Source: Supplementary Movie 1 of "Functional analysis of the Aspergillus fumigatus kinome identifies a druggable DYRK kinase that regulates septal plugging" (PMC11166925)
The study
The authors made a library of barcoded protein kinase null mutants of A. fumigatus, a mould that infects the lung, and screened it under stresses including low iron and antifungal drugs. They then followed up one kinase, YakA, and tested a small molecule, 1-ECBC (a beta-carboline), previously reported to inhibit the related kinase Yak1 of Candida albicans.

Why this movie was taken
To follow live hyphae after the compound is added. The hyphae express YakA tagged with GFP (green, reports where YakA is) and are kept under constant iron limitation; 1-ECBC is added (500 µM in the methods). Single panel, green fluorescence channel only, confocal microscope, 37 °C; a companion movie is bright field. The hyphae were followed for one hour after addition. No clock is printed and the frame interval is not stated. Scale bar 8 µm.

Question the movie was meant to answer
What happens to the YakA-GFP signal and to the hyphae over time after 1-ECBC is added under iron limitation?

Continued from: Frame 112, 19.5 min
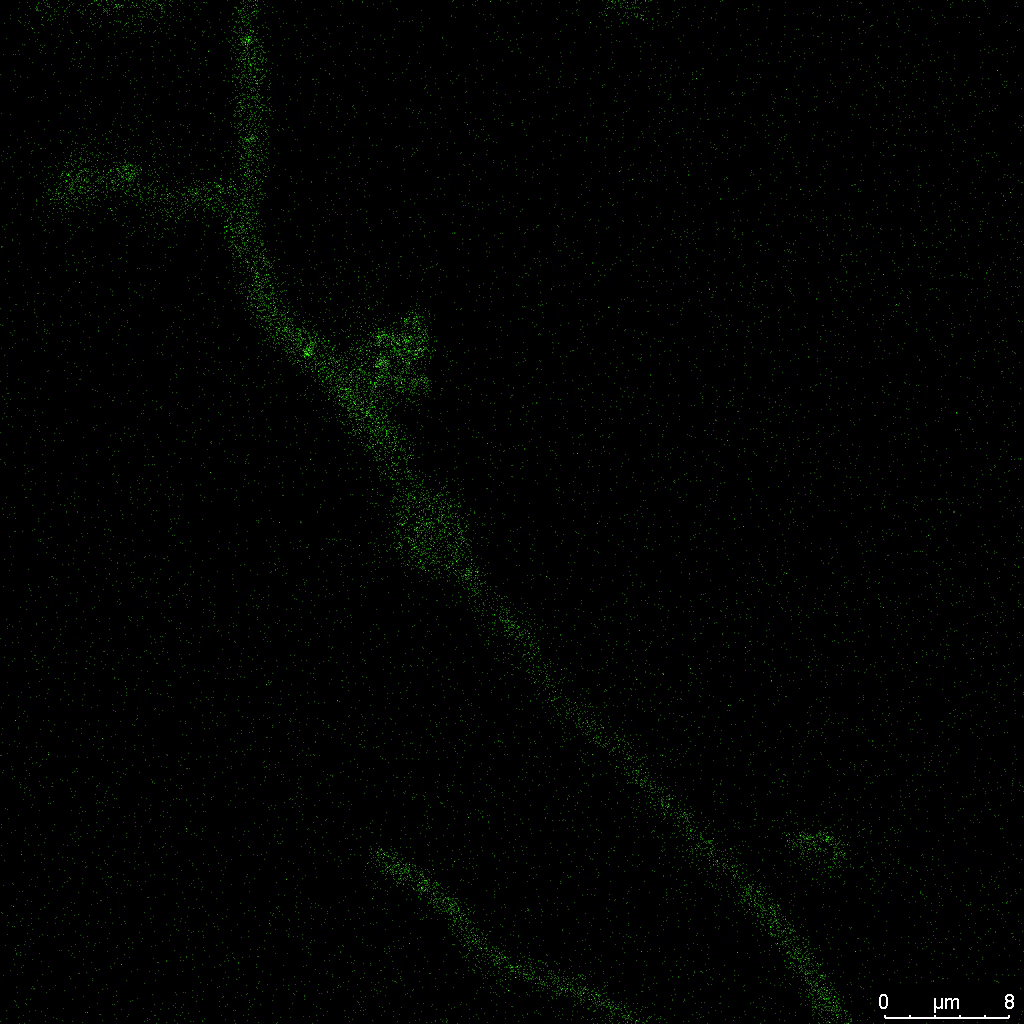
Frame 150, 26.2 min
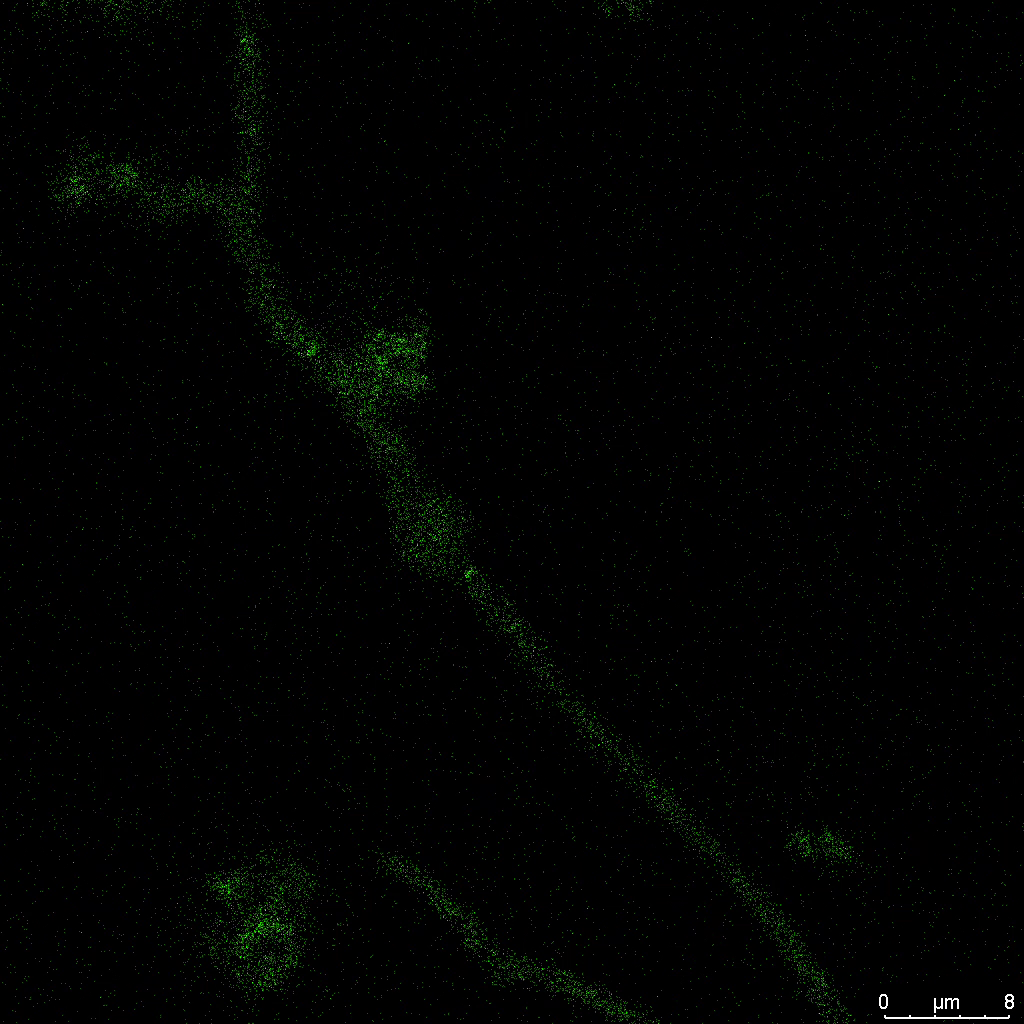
The hypha goes on holding YakA at its fixed sites, while the dim cytoplasmic pool persists. The branch-side focus stays in place throughout and stands out most at about 23 and 25 minutes, but on average it is only slightly stronger than in the first minutes. The upper spot is steadier too, and the cytoplasm of the upper hypha is now well in focus. Better focus is therefore enough to explain the clearer foci, and no YakA recruitment need have occurred. The neck site drops out only momentarily at 23 minutes, then returns at its usual strength and is distinct now.

The neighbouring hypha's tip does not advance over nearly seven minutes, so extension is arrested or very slow, though iron scarcity alone could cause this.

A ragged body about 7 by 9 µm appears near that tip within about a minute, joined to neither hypha. In the companion bright-field movie it arrives as a blurred shadow and sharpens into a granular clump like the earlier two, so loose material, probably precipitated compound, is settling onto the focal plane. Its signal says nothing about YakA.

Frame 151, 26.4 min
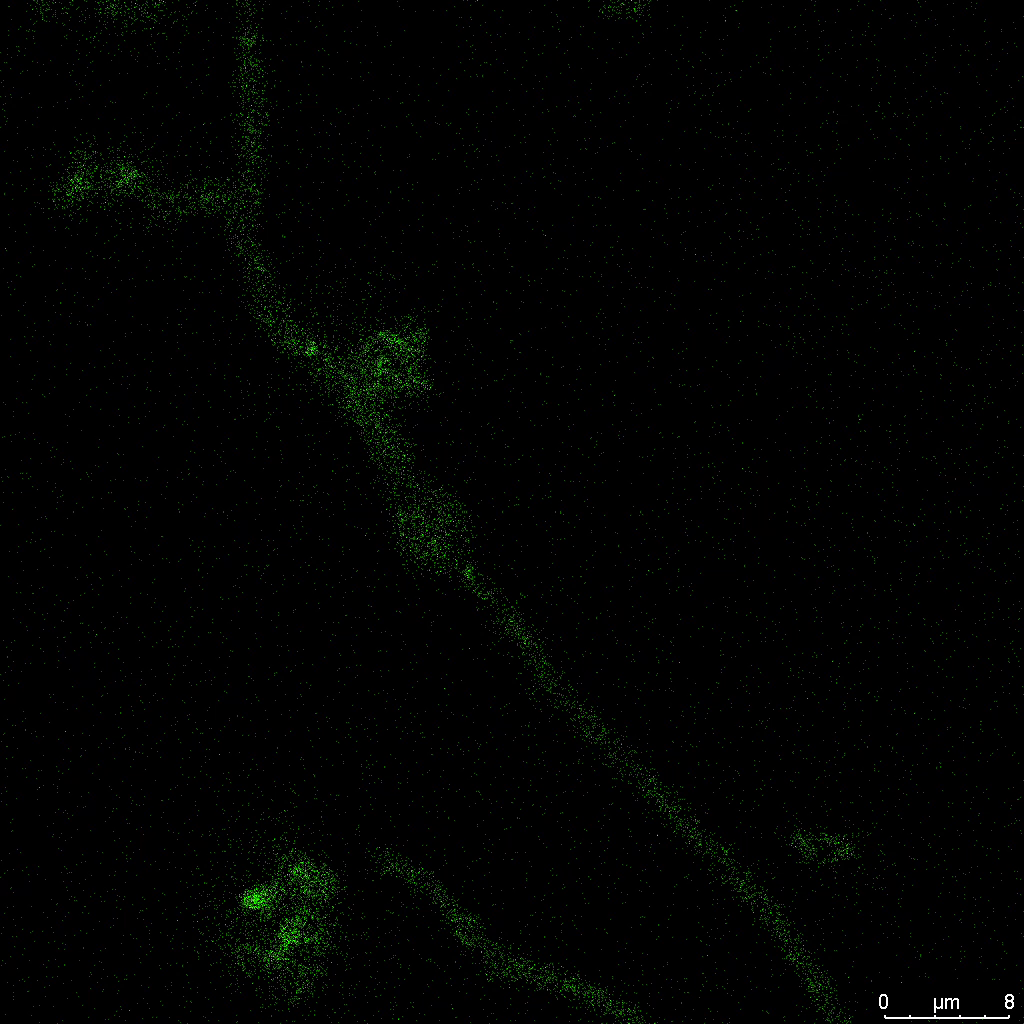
The hypha holds YakA just as it did about ten seconds ago: the branch-side focus and the neck site both stay in place above the dim cytoplasmic pool. Seeing the two together again supports YakA held at stable structures, probably septal pores, but this interval is too short to reveal recruitment or loss. Nor can it test growth, although the neighbouring hypha's end has not moved.

The loose body does the moving. Its lobes shift together by about 2 µm toward that end, and one condenses into the brightest spot in the field. A walled, anchored hypha could not move sideways this way, so the body is probably a clump drifting or turning, with that lobe coming into focus. The spot should not be read as YakA gathering. Cell debris may autofluoresce, and beta-carbolines are themselves fluorescent, mostly in the blue, so compound precipitate also remains possible.

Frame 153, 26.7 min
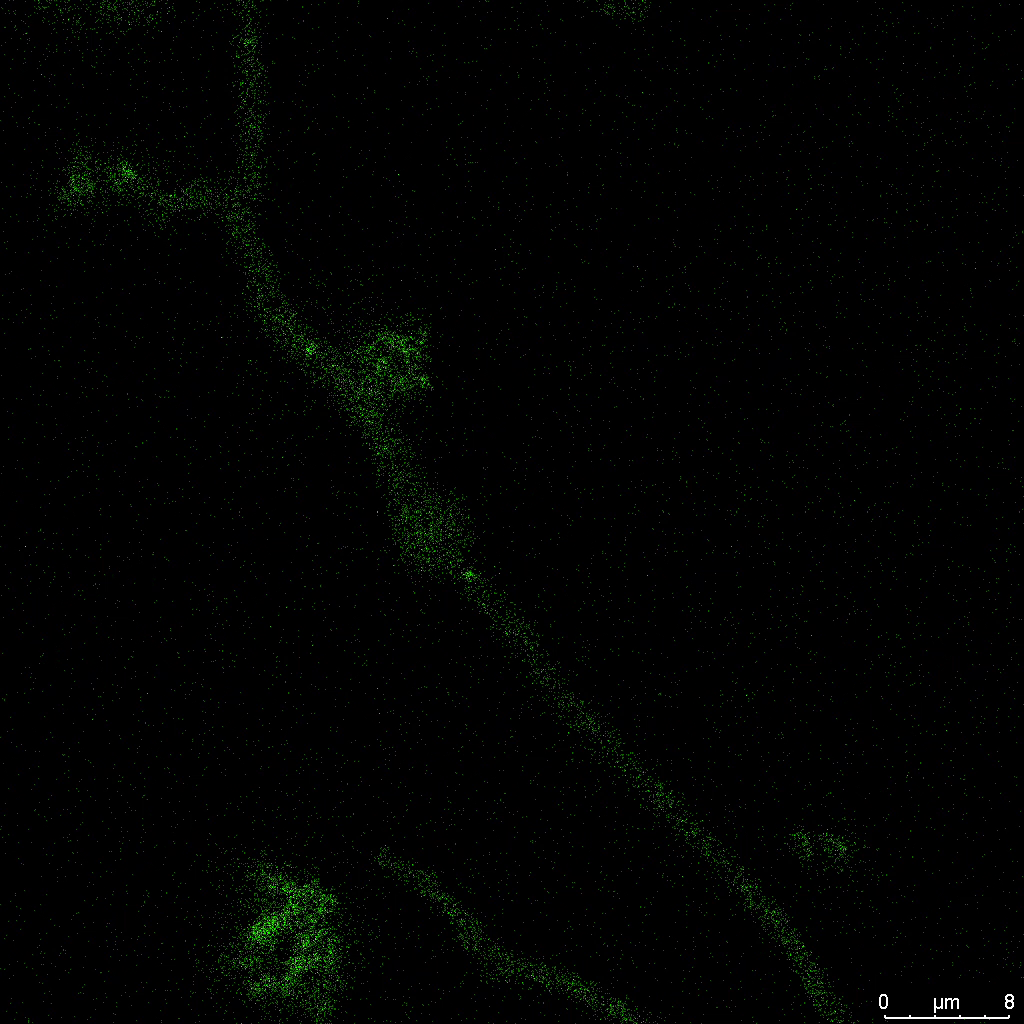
The hypha keeps YakA where it was: over these twenty seconds the neck site and the branch-side focus both stay in place above an unchanged cytoplasmic pool. The neck site is sharper at the end while the branch-side focus is slightly weaker. This is the same out-of-step flicker as before, so it supports YakA held at fixed structures, probably septal pores, without showing new recruitment.

The loose body keeps moving. Its bright lobe slides roughly 2 µm and opens from a compact spot into an elongated ridge, while the neighbouring lobes shift the same way and a dim hollow appears between them. The spot's brief life supports the earlier reading of a clump turning through the focal plane, and weakens any idea that YakA was condensing there. Debris and compound precipitate both remain possible.

The neighbouring hypha's end does not move with the clump or advance, so it remains anchored, though this is too short to judge growth.

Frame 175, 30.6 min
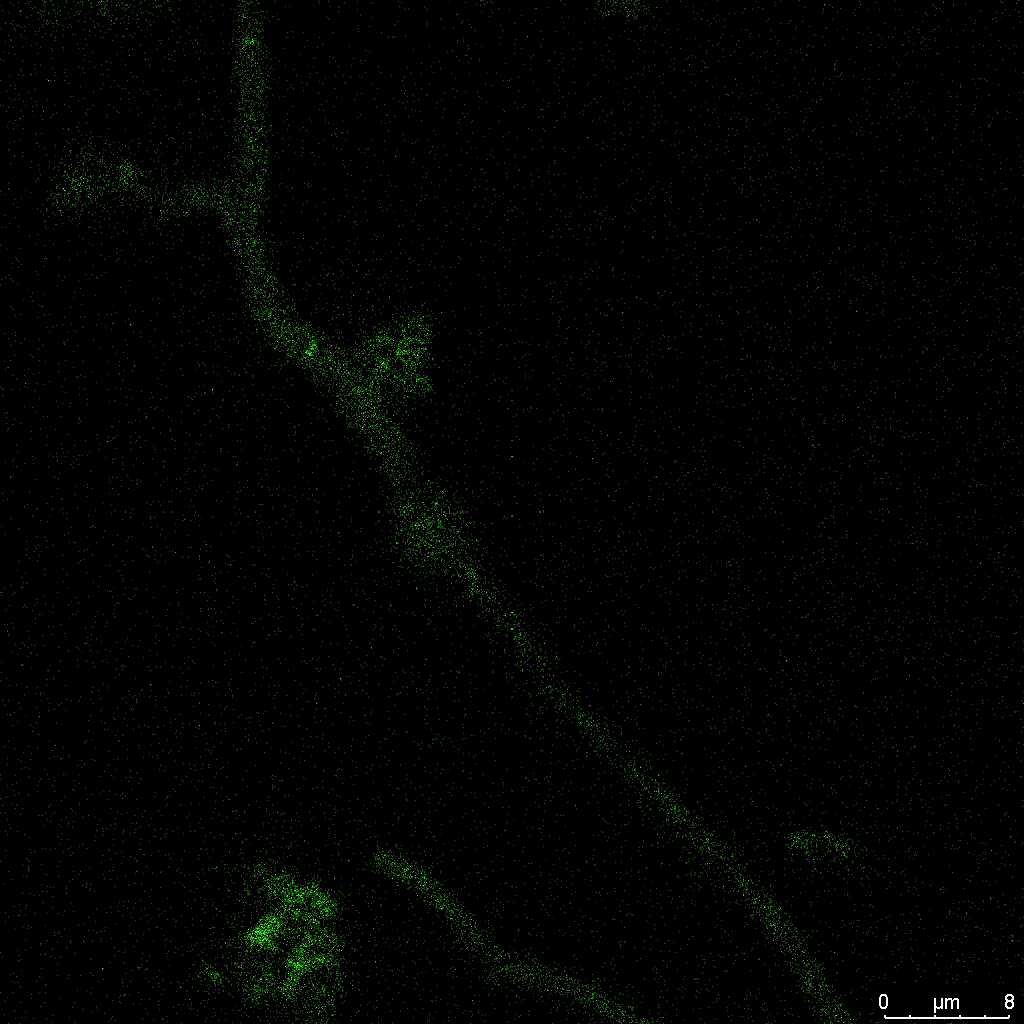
The hypha holds YakA at the branch-side focus without interruption: over these four minutes the focus never disappears or migrates. It is nearly as strong at the start of the hour as it is now, and the cytoplasmic pool is not visibly depleted, so the focus shows YakA being retained rather than accumulating. The simplest reading is a stable pool at a septal pore that 1-ECBC does not dislodge. Whether the inhibitor reaches and blocks this pool of kinase cannot be told from this movie.

The upper site also recurs through most of the interval. The neck site flickers, sharpening at 29.9 minutes and turning diffuse now, just as the neighbouring hypha becomes clearer. A focus change explains that better than YakA release.

The neighbour's tip does not advance, so extension still looks arrested or very slow. The side branch keeps its rounded tip in bright field beneath the loose material. The clump near the neighbour has stopped drifting, as settled precipitate would.

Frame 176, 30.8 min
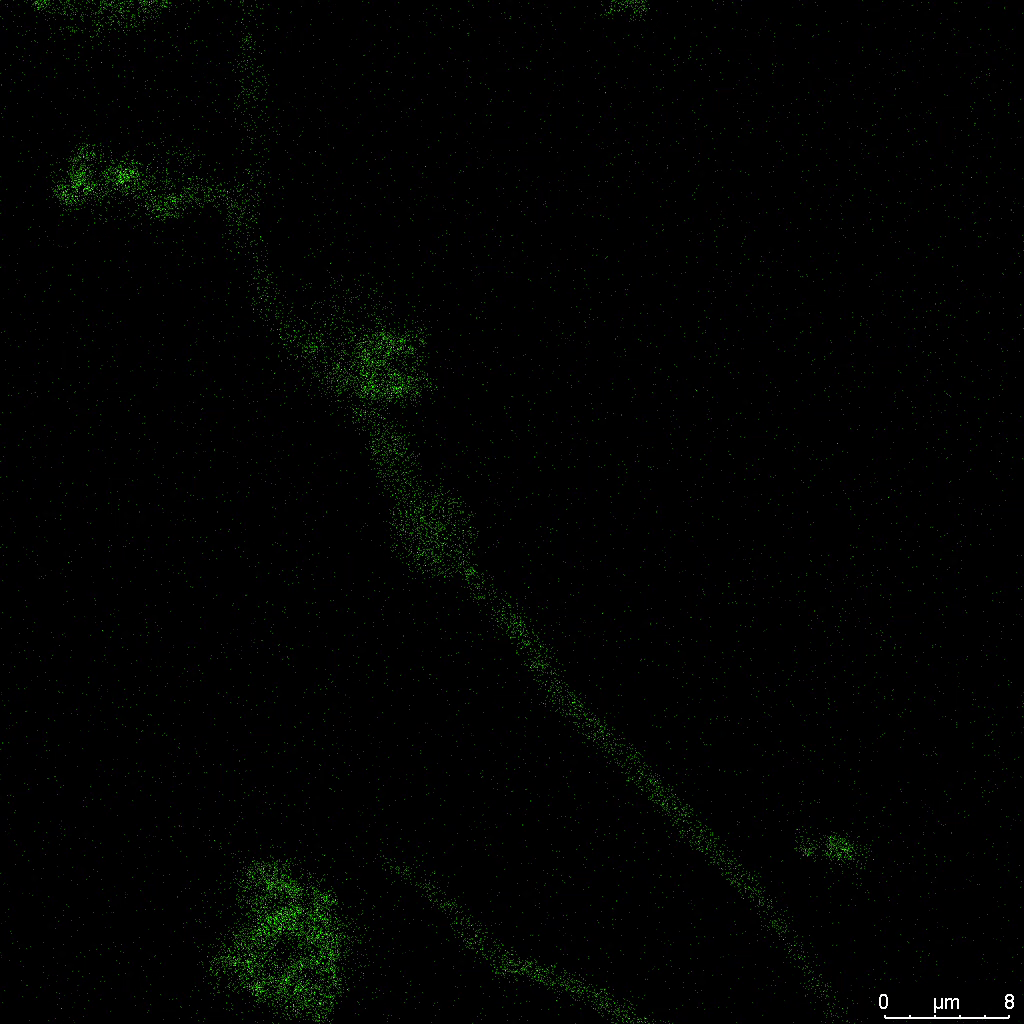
The hypha has probably not released YakA in these ten seconds, even though the branch-side focus is no longer distinct. The cytoplasmic signal of the upper hypha falls with it, and the neighbouring hypha's end fades, while the swelling becomes better outlined and every loose body gains signal. YakA could not plausibly move from walled hyphae into several separate bodies so quickly; a jump in focal plane explains all of it, and the outlines of every hypha change at the same moment in the companion bright-field movie. The lost focus therefore does not show release.

The loose bodies evidently lie at a different height from the upper hypha. The clump near the neighbouring hypha now appears as a broad, rounded mass with hollows, and the material by the side branch resolves into lumps, as clustered precipitate or debris might. The clump has not moved sideways, so its new outline is a different optical slice.

The neighbour's dimming end is not evidence of retraction, and growth cannot be judged here.

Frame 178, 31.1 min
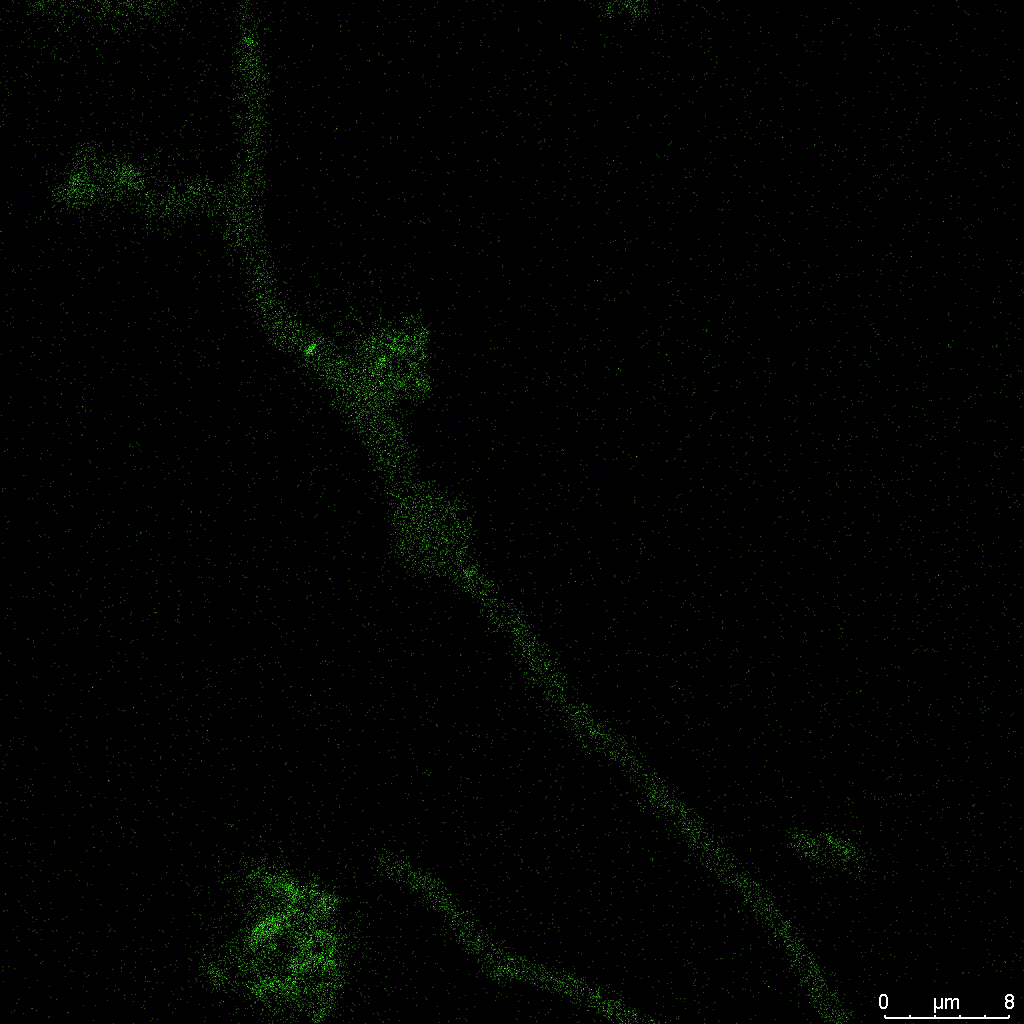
The hypha has kept YakA at its fixed sites: the branch-side focus returns in its old place within twenty seconds, so its loss in the last note was not release. The upper hypha's cytoplasmic signal recovers first and the focus sharpens about ten seconds later. The neighbouring hypha's end also clears as the loose material by the side branch dims, so the focal plane has probably swung back. A small structure would be expected to reappear later than the full depth of cytoplasm around it.

The focus is now compact, about 0.7 µm across the hypha and 0.5 µm along it, and centred in a hypha roughly 2 µm wide. That fits YakA at a septal pore better than along a whole septum. The companion bright-field movie shows a faint band across the hypha here, although no pore protein is labelled. The neck and upper sites are also visible, more weakly. The rebound shows how far a small focus change alters the apparent strength of these sites, so it is no evidence of new recruitment.

The neighbour's end returns without having advanced.

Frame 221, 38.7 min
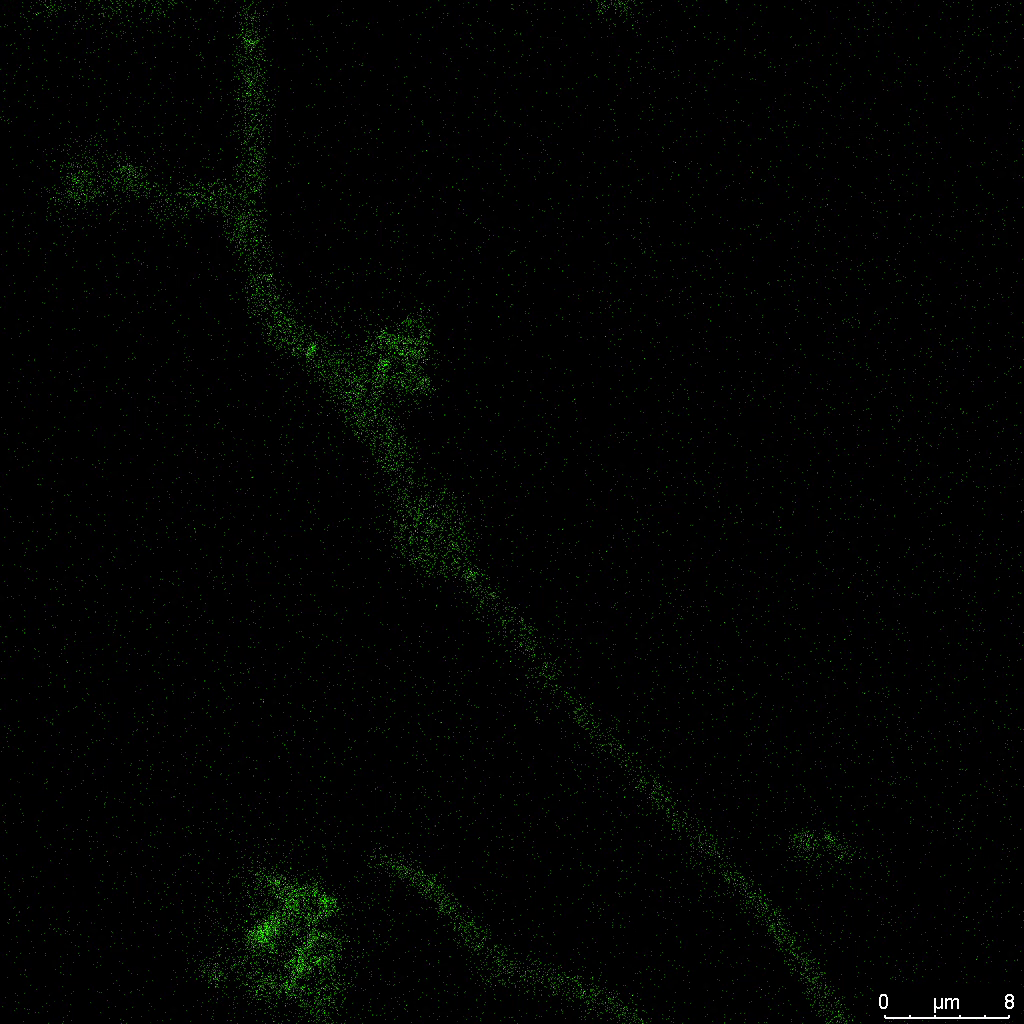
The hypha keeps YakA at the branch-side focus throughout these seven and a half minutes, without a lasting gain. The focus is strongest in the first minute or so, weakens by 33.6 minutes, then flickers in the same place at about the level it had in the first minutes of the movie. The upper site dips at the same time, so the brief peak was probably good focus rather than extra YakA. A small, steady share of the kinase is still held at a likely septal pore. The neck site also recurs in its old place, and is faint now.

The cytoplasmic pool persists and the swelling keeps its shape, so there is no sign that the hypha has burst or leaked its contents, although this does not prove it is alive. In the companion bright-field movie the thin hypha beyond the neck contains rounded vacuoles, and a small new one is forming next to the neck site. The neighbouring hypha's tip still has not advanced, which makes extension arrest more convincing. Whether 1-ECBC or iron scarcity causes it remains open.

